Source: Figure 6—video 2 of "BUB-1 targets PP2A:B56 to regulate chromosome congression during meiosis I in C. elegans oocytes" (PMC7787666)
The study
The authors film meiosis I in fertilised oocytes dissected from C. elegans, to learn what the phosphatase PP2A does there and how its B56 regulatory subunits, PPTR-1 and PPTR-2, are positioned. Worm oocytes carry six pairs of homologous chromosomes (bivalents) on an acentrosomal spindle.

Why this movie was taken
It compares wild type (top row) with a mutant (bottom row, S283A) in which serine 283 of the endogenous kinase BUB-1 is changed to alanine; this serine lies in a candidate B56-binding motif (LxxIxE). Left column: PPTR-2::GFP (endogenous tag), grey; middle: mCherry::histone (chromosomes), grey; right: merge, PPTR-2 green and chromosomes magenta. Spinning-disk confocal, maximum-intensity projections; the GFP panels are labelled despeckled and both rows have the same printed intensity scaling. Printed times are seconds relative to metaphase I (0 = last frame before chromosome separation is detected), from -20 to 220 s in the frames seen. Scale bar 10 µm.

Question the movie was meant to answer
Does changing serine 283 of BUB-1 affect where PPTR-2 is found, or how much of it is there, during meiosis I?

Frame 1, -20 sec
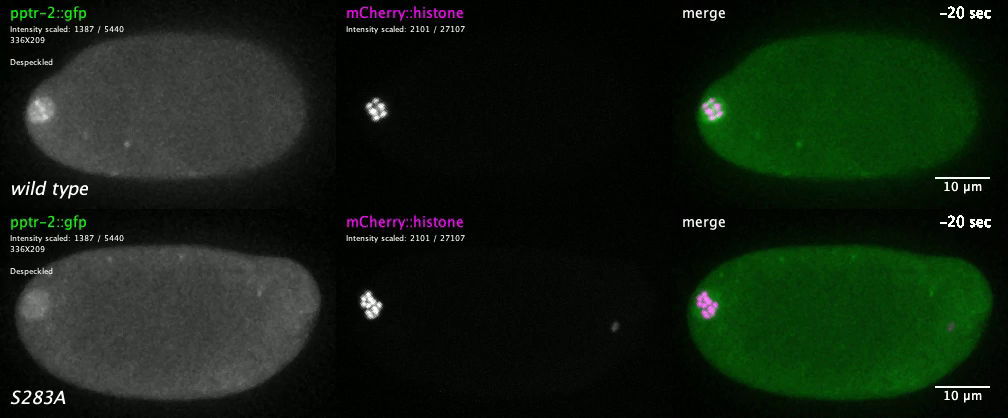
Both fertilised oocytes are held near metaphase I, with their bivalents gathered on a small acentrosomal spindle at one end of the cell, where the first polar body will later form. The histone marker shows the bivalents as a compact cluster in each. The faint histone spot at the far end of the mutant is probably the condensed sperm DNA.

PP2A removes phosphates that kinases add to chromosome and spindle proteins, and its B56 subunits, here PPTR-2, steer it by binding short LxxIxE motifs on partner proteins. BUB-1 is known from other work to sit on the cup-like kinetochores around each bivalent and in the ring complex between homologs (PMC10005782), so it could dock PP2A-B56 there. Changing serine 283 to alanine probes that link, since phosphorylation within such motifs can strengthen B56 binding (PMC12357305).

A difference is already visible before separation. Wild-type PPTR-2 forms a few bright foci within the chromosome cluster, lying beside and between the histone masses rather than on their centres, above a hazier pool filling the spindle region. That suits docking on bivalent surfaces or in the ring complexes, though a projection cannot separate them. In S283A the haze remains about as bright away from the chromosomes, but the foci are largely missing and PPTR-2 over the chromosomes is only about half as strong, while the cytoplasm is about as bright as in wild type. This fits a loss of chromosome docking rather than a loss of PPTR-2 protein, though one oocyte of each genotype cannot settle it.

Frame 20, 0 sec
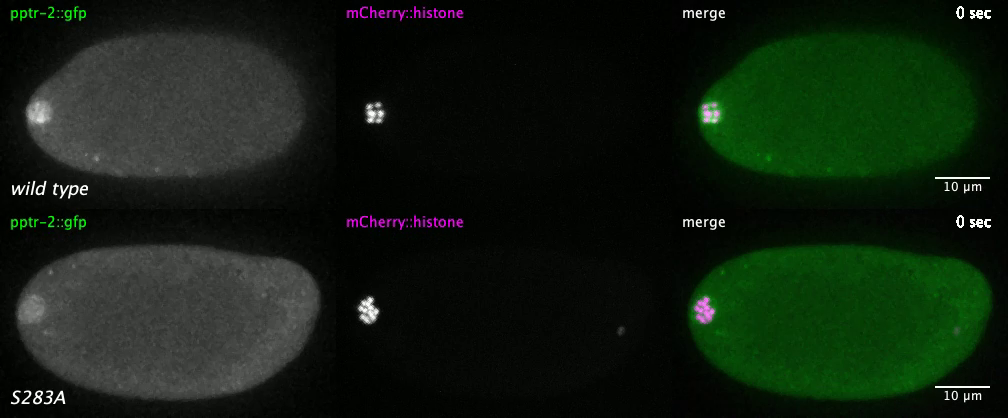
Both oocytes reach the last moment before separation is detected, with their homologs still held together. The bivalents do change arrangement over this 20-second step: in wild type they now appear as two neat short rows of histone lobes, and in S283A as a tighter rosette. This probably reflects bivalents shifting, or the spindle turning, as the oocyte prepares for anaphase, and a projection of a tilted spindle could exaggerate it.

Wild-type PPTR-2 stays concentrated in the chromosome cluster at nearly the same strength, so its new pattern needs no extra recruitment. Its brightest patch now lies in the gap between the two rows. If the rows are the two sides of bivalents seen from the side, this is where the ring complexes sit, and other work reports phosphorylation-dependent recruitment of PP2A-B56 to them by BUB-1 (PMC10005782). In S283A, PPTR-2 still fills the spindle region as a dim haze without strong chromosome foci, at about half the wild-type level over the chromosomes. The defect therefore persists up to anaphase onset, which makes a brief delay in loading less likely and supports serine 283 of BUB-1 being needed for docking. The remaining haze suggests that PPTR-2 enters or is retained in the spindle region by another route.

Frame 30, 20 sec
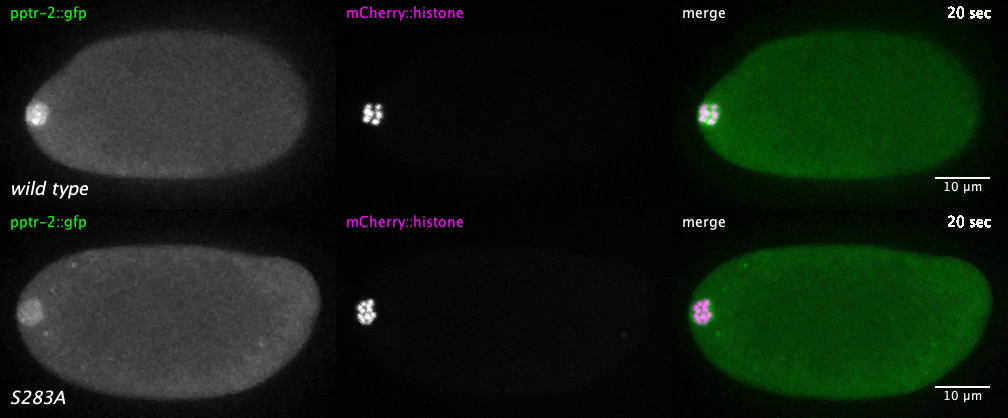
The homologs are probably just starting to part. By the movie's timing convention, this is the first time point at which separation can be detected. Wild-type chromosomes now form two small groups with a narrow gap, and the S283A cluster has rearranged into a more ordered array without a wide gap. From other work, this step follows separase cleaving the cohesin that holds homologs together, although nothing here reports on separase.

In wild type, PPTR-2 becomes brighter over the chromosomes and brightest of all in the gap between the parting groups, with less over the histone itself. PP2A-B56 therefore does not leave as anaphase begins but is concentrated between homologs, where ring complexes would lie. The total in the spindle region rises only slightly, so much of the gain may come from packing into a smaller space, or from rotation stacking signal in the projection. S283A chromosomes rearrange as well, yet PPTR-2 remains a nearly even haze, with no bright centre. Progress past metaphase thus does not restore docking, and the mutant's weak chromosome signal does not visibly prevent its chromosomes from moving at this stage.

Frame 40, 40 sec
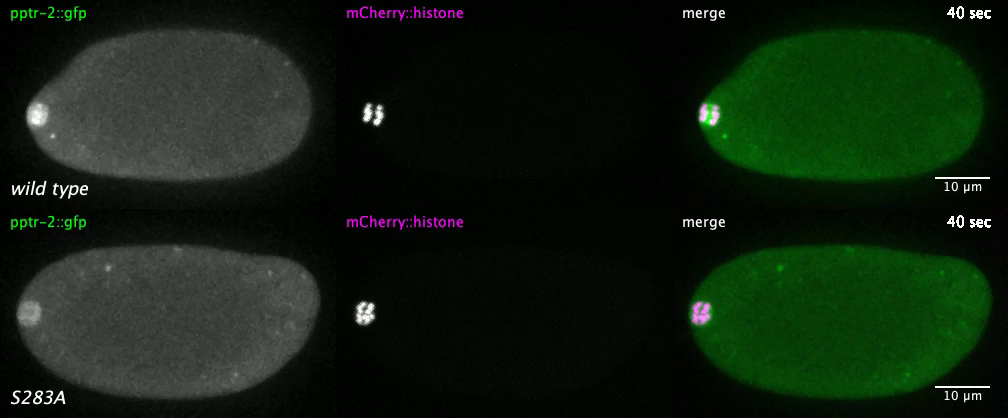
Wild-type homologs have now clearly parted: the histone marker shows two parallel sets, one nearer the cortex where the polar body will form, with about 2.0 µm between their centres. S283A chromosomes also resolve into two groups, but these still touch and are about 1.5 µm apart. That lag could reflect slower early separation, a different tilt of the spindle, or simply variation between oocytes.

As wild-type chromosomes separate, PPTR-2 is strongest in the space between the sets and spreads onto their inward faces, so much PP2A-B56 lies where the anaphase central spindle forms. In other work on worm oocytes, BUB-1 moves from kinetochores to this space after anaphase onset, and microtubules that later fill it help push chromosomes apart (PMC5684144); whether BUB-1 holds PPTR-2 there is a guess. In S283A, PPTR-2 covers the spindle as a dim haze, slightly brighter toward its edges and with no peak between the groups. Early anaphase thus does not rescue recruitment there, yet separation begins without it.

Small PPTR-2::GFP puncta persist in the cytoplasm of both genotypes, as before separation, so they are probably unrelated to the mutation.

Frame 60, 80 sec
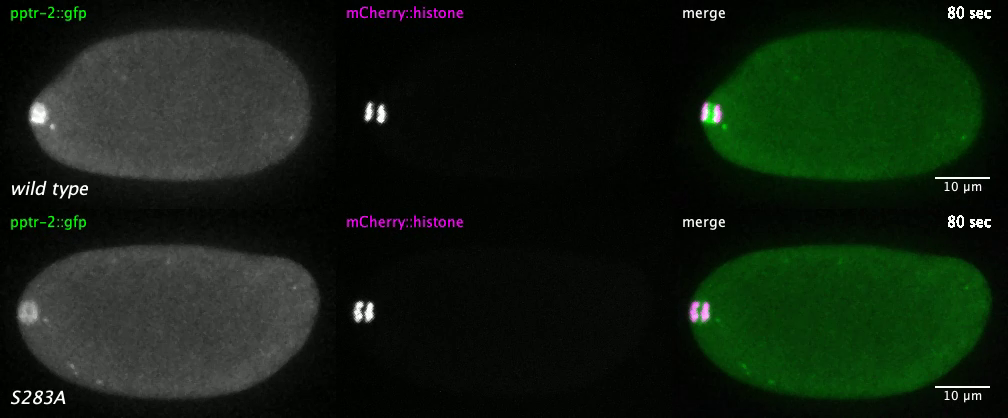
Both oocytes continue anaphase I, with the mutant still behind. S283A chromosomes, still touching in places at 60 s, now form two parallel sets about 1.9 µm apart, against about 2.3 µm in wild type. The gap is clear, so the mutant can separate its homologs; the lag may reflect slower movement, a less exact zero time or variation between oocytes.

In wild type, PPTR-2 now lies strongly between the two sets and along their inward faces, while their outer sides show mostly histone. PP2A-B56 is therefore concentrated in the region between homologs, perhaps along with BUB-1, which other work places there in mid-anaphase (PMC5684144), though BUB-1 is not imaged here. There it could help balance kinase activity as the microtubules between the chromosomes reorganise.

S283A PPTR-2 remains much dimmer, above all between the sets, where it has less than half the wild-type signal. Its haze is now resolving into two bands over the chromosomes, brighter than the space between. The total in the spindle region is nearly unchanged since metaphase while that region shrinks by about a quarter. PPTR-2 is therefore probably being concentrated onto the chromosomes as the spindle compacts, through a route independent of serine 283. The mutation's effect thus extends into mid-anaphase mainly as a missing central pool.

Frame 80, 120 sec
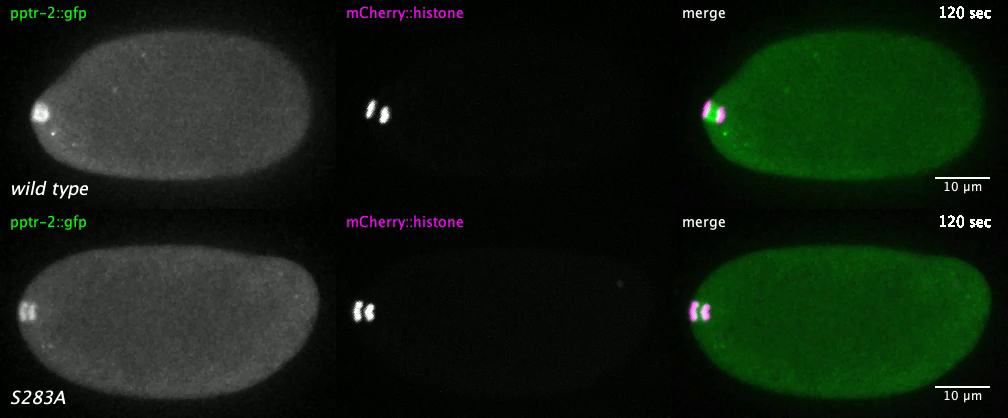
Anaphase I continues slowly in both oocytes. The wild-type sets move apart from about 2.3 to 2.75 µm and become offset from each other as the spindle axis turns, while the S283A gap changes little and stays near 2.1 µm. Separation therefore lags most clearly now in the mutant, although variation between oocytes remains possible.

Wild-type PPTR-2 remains concentrated between the sets and on their inward faces, slightly dimmer by 120 s. PP2A-B56 thus persists where the central spindle should be.

In S283A, PPTR-2 sharpens into two bands over the chromosome sets and their inward faces, with a dimmer space between them. These bands have brightened since metaphase while wild-type signal over the chromosomes has declined, so the two genotypes now carry similar amounts there. The amount over the whole S283A spindle stays nearly steady, which suggests gathering of the existing pool more than new recruitment. This strengthens the case for a chromosome association that does not need serine 283, perhaps through another part of BUB-1 or another partner. What the mutant still lacks most clearly is the enrichment between the sets, where it has little more than half the wild-type signal. Its cytoplasmic signal is still similar to wild type, which again argues against simple protein loss.

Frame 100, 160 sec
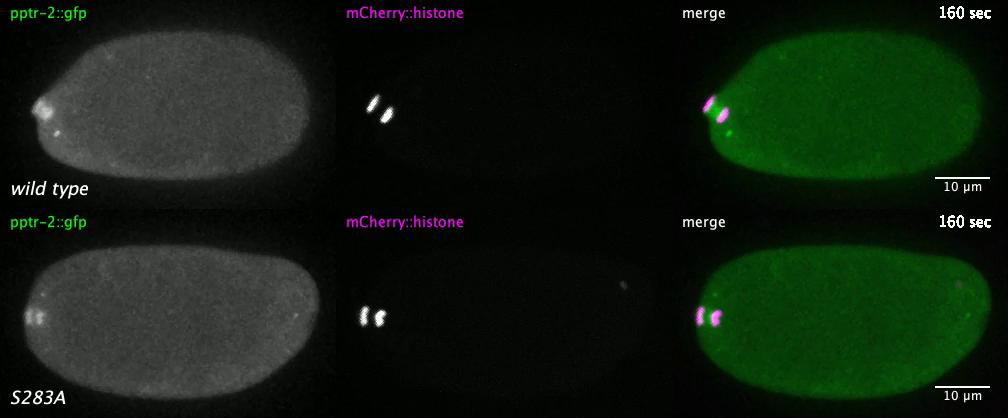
Both oocytes push their chromosome sets farther apart in late anaphase I. The S283A gap widens faster over these 40 s, from about 2.1 to 2.9 µm, but remains shorter than the wild-type gap of about 3.3 µm, so this looks like a delay or variation between oocytes rather than a block to segregation. In wild type the spindle axis turns further, and the outer set sits in a small bulge of the cell surface. This may be the start of polar body extrusion, but no constriction is visible yet.

Wild-type PPTR-2 still bridges the two sets but is dimmer there, while the cytoplasm stays steady. Bleaching alone therefore fits poorly, and the chromosomes move apart normally in view, so the turning spindle does not readily explain the loss. PP2A-B56 is probably leaving as its docking partners disperse or lose the phosphorylation that favours binding; in other work BUB-1 leaves the spindle in late anaphase (PMC6679583). In S283A the two chromosome-associated bands hold until about 140 s and then also fade, with no strong central band. Both genotypes are thus losing PPTR-2, and their difference is smaller because the mutant had gathered signal on its chromosomes while wild type fell from a higher level.

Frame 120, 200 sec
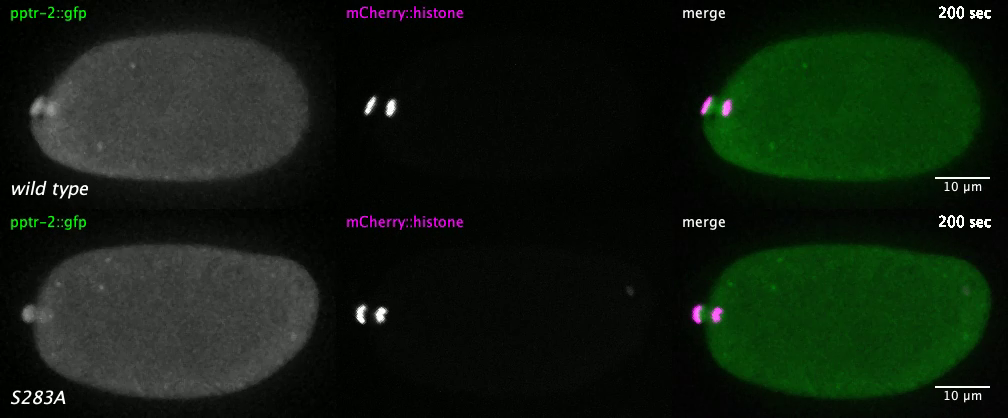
Both oocytes now begin to extrude the first polar body, so anaphase I is giving way to the unequal division that discards one chromosome set. In S283A, the surface bulges by 180 s and by 200 s forms a small round bud with a narrowing base, holding the outer set. In wild type, the outer set also protrudes, while the inner set swings into line behind it, reducing the earlier tilt. The gap widens in both, and the mutant at about 3.6 µm now nearly matches wild type at about 3.8 µm. In other work, an actomyosin ring drives this constriction (PMC10569601); actin is not imaged here.

Wild-type PPTR-2 loses most of its bridge between the sets, leaving two dimmer patches on their inward faces. Cytoplasmic signal is steady and the spindle straightens as the bridge fades, which supports real loss from the central region. S283A loses PPTR-2 between its sets too, so departure at this stage does not need serine 283. There PPTR-2 becomes brighter in the bud than around the inner set, because the inner signal falls while the bud signal holds, perhaps because it is confined there. Strong docking through serine 283 thus seems unnecessary for extrusion to begin.

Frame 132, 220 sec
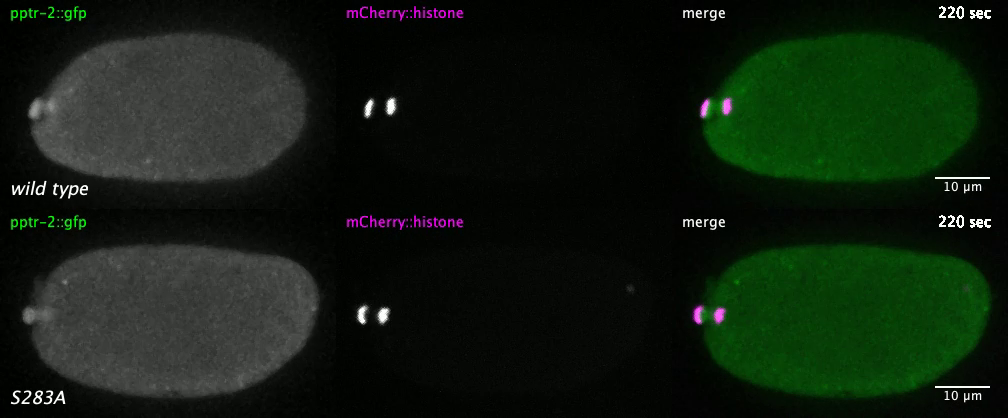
Both oocytes continue extruding the first polar body, but neither visibly cuts it off in the last time point. The wild-type outer set turns nearly parallel to the inner one as the spindle axis keeps straightening. The sets move apart by a further 0.3 µm in both genotypes, reaching about 4.0 µm in wild type and 3.9 µm in S283A, so the mutant's earlier lag has almost gone. A faint protrusion appears beside the S283A bud, probably a membrane bleb from the contracting cortex.

Wild-type PPTR-2 is now somewhat brighter beside the outer set, on its inward face, than near the inner set. The outer signal has not risen; the inner one has fallen. S283A shows a similar imbalance, so the late bud signal probably does not depend on serine 283 and may be PPTR-2 held in the bud while the inner pool disperses into the large cytoplasm.

Overall, the S283A oocyte has about half the wild-type PPTR-2 over its chromosomes at metaphase and lacks the strong pool between the sets in anaphase, despite similar cytoplasmic signal, but it gathers a near wild-type amount on the chromosomes by mid-anaphase. This fits BUB-1 serine 283 recruiting PP2A-B56 between homologs, with other routes to chromosomes remaining. Homologs still separate, but one oocyte per genotype cannot exclude subtler segregation defects.

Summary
PP2A removes phosphates that kinases place on meiotic proteins, and its B56 subunits steer it to partners that carry LxxIxE motifs. Both oocytes begin with bivalents clustered near the cortex (-20 to 0 s). In wild type, PPTR-2 is concentrated beside and between the histone masses. In S283A it forms mainly a dim haze over the spindle region, with about half the signal over the chromosomes. Homologs begin to part at about 20 s and form two sets by 40 s in wild type; the mutant shows a clear gap by 80 s, lags by up to about 0.6 µm at 120 s, and almost catches up by 200–220 s (3.9 against 4.0 µm). Wild-type PPTR-2 lies strongly between the sets and on their inward faces, and fades from there between about 120 and 200 s. S283A never forms this strong central pool, but its haze gathers into two bands over the chromosomes that approach the wild-type chromosome level by 120 s and fade after 140 s. The spindle region shrinks by about a third from 0 to 120 s in both, which helps concentrate the signal. By 200–220 s both oocytes are extruding a polar body, with no visible cut-off. PP2A-B56 targeting thus changes through anaphase, and strong targeting through serine 283 seems unnecessary for gross homolog separation here.

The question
Yes: in these oocytes, changing BUB-1 serine 283 roughly halves PPTR-2 over the chromosomes at metaphase and strongly reduces the pool between homologs in anaphase. The -20 to 20 s frames show bright wild-type foci against mutant haze, and 80 s shows the missing central pool. Chromosome-associated signal becomes similar by 120 s, because the mutant gathers PPTR-2 there as well as because wild type declines; afterwards both lose it. Cytoplasmic signal is similar under identical scaling, so mislocalisation fits better than loss of protein. The movie answers the qualitative question clearly but the amount only partly: there is one oocyte per genotype, and the brightest wild-type signal reaches the display limit at about 20–120 s, so the difference there is a minimum. It does not image BUB-1 or show direct binding, so reduced BUB-1 localisation remains an alternative.

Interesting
1. PPTR-2 fills the spindle region without serine 283, then gathers onto the chromosomes (60–140 s) while its total there stays nearly steady. Organelle exclusion could enrich the haze, and another part of BUB-1 could hold the chromosome bands. In companion recordings of this study, bub-1(RNAi) leaves only a weak haze, and mutating the LxxIxE motif together with the kinase domain leaves haze without clear bands. I am confident of the bands but unsure of their cause. Imaging S283A combined with the kinase-domain mutation would test it.

2. Wild-type PPTR-2 concentrates between homologs, then largely leaves by 200 s. It may follow BUB-1, which in other work peaks between homologs in early anaphase and leaves the spindle late (PMC6679583), or lose docking as the motif is dephosphorylated. I am fairly confident of the redistribution and cannot judge the mechanism. Two-colour BUB-1 and PPTR-2 imaging, with phosphomimetic S283, could test it.

3. At 220 s both genotypes show brighter PPTR-2 in the bud than near the inner set, because the inner signal falls while the bud holds. This could mean confinement by the narrowing neck or docking independent of serine 283. I am moderately confident of the asymmetry, since position in depth could affect brightness. In the bub-1(RNAi) recording the bud is not brighter than the cytoplasm, so confinement of free protein alone seems insufficient. FRAP in the bud and comparison with inert GFP would test this.

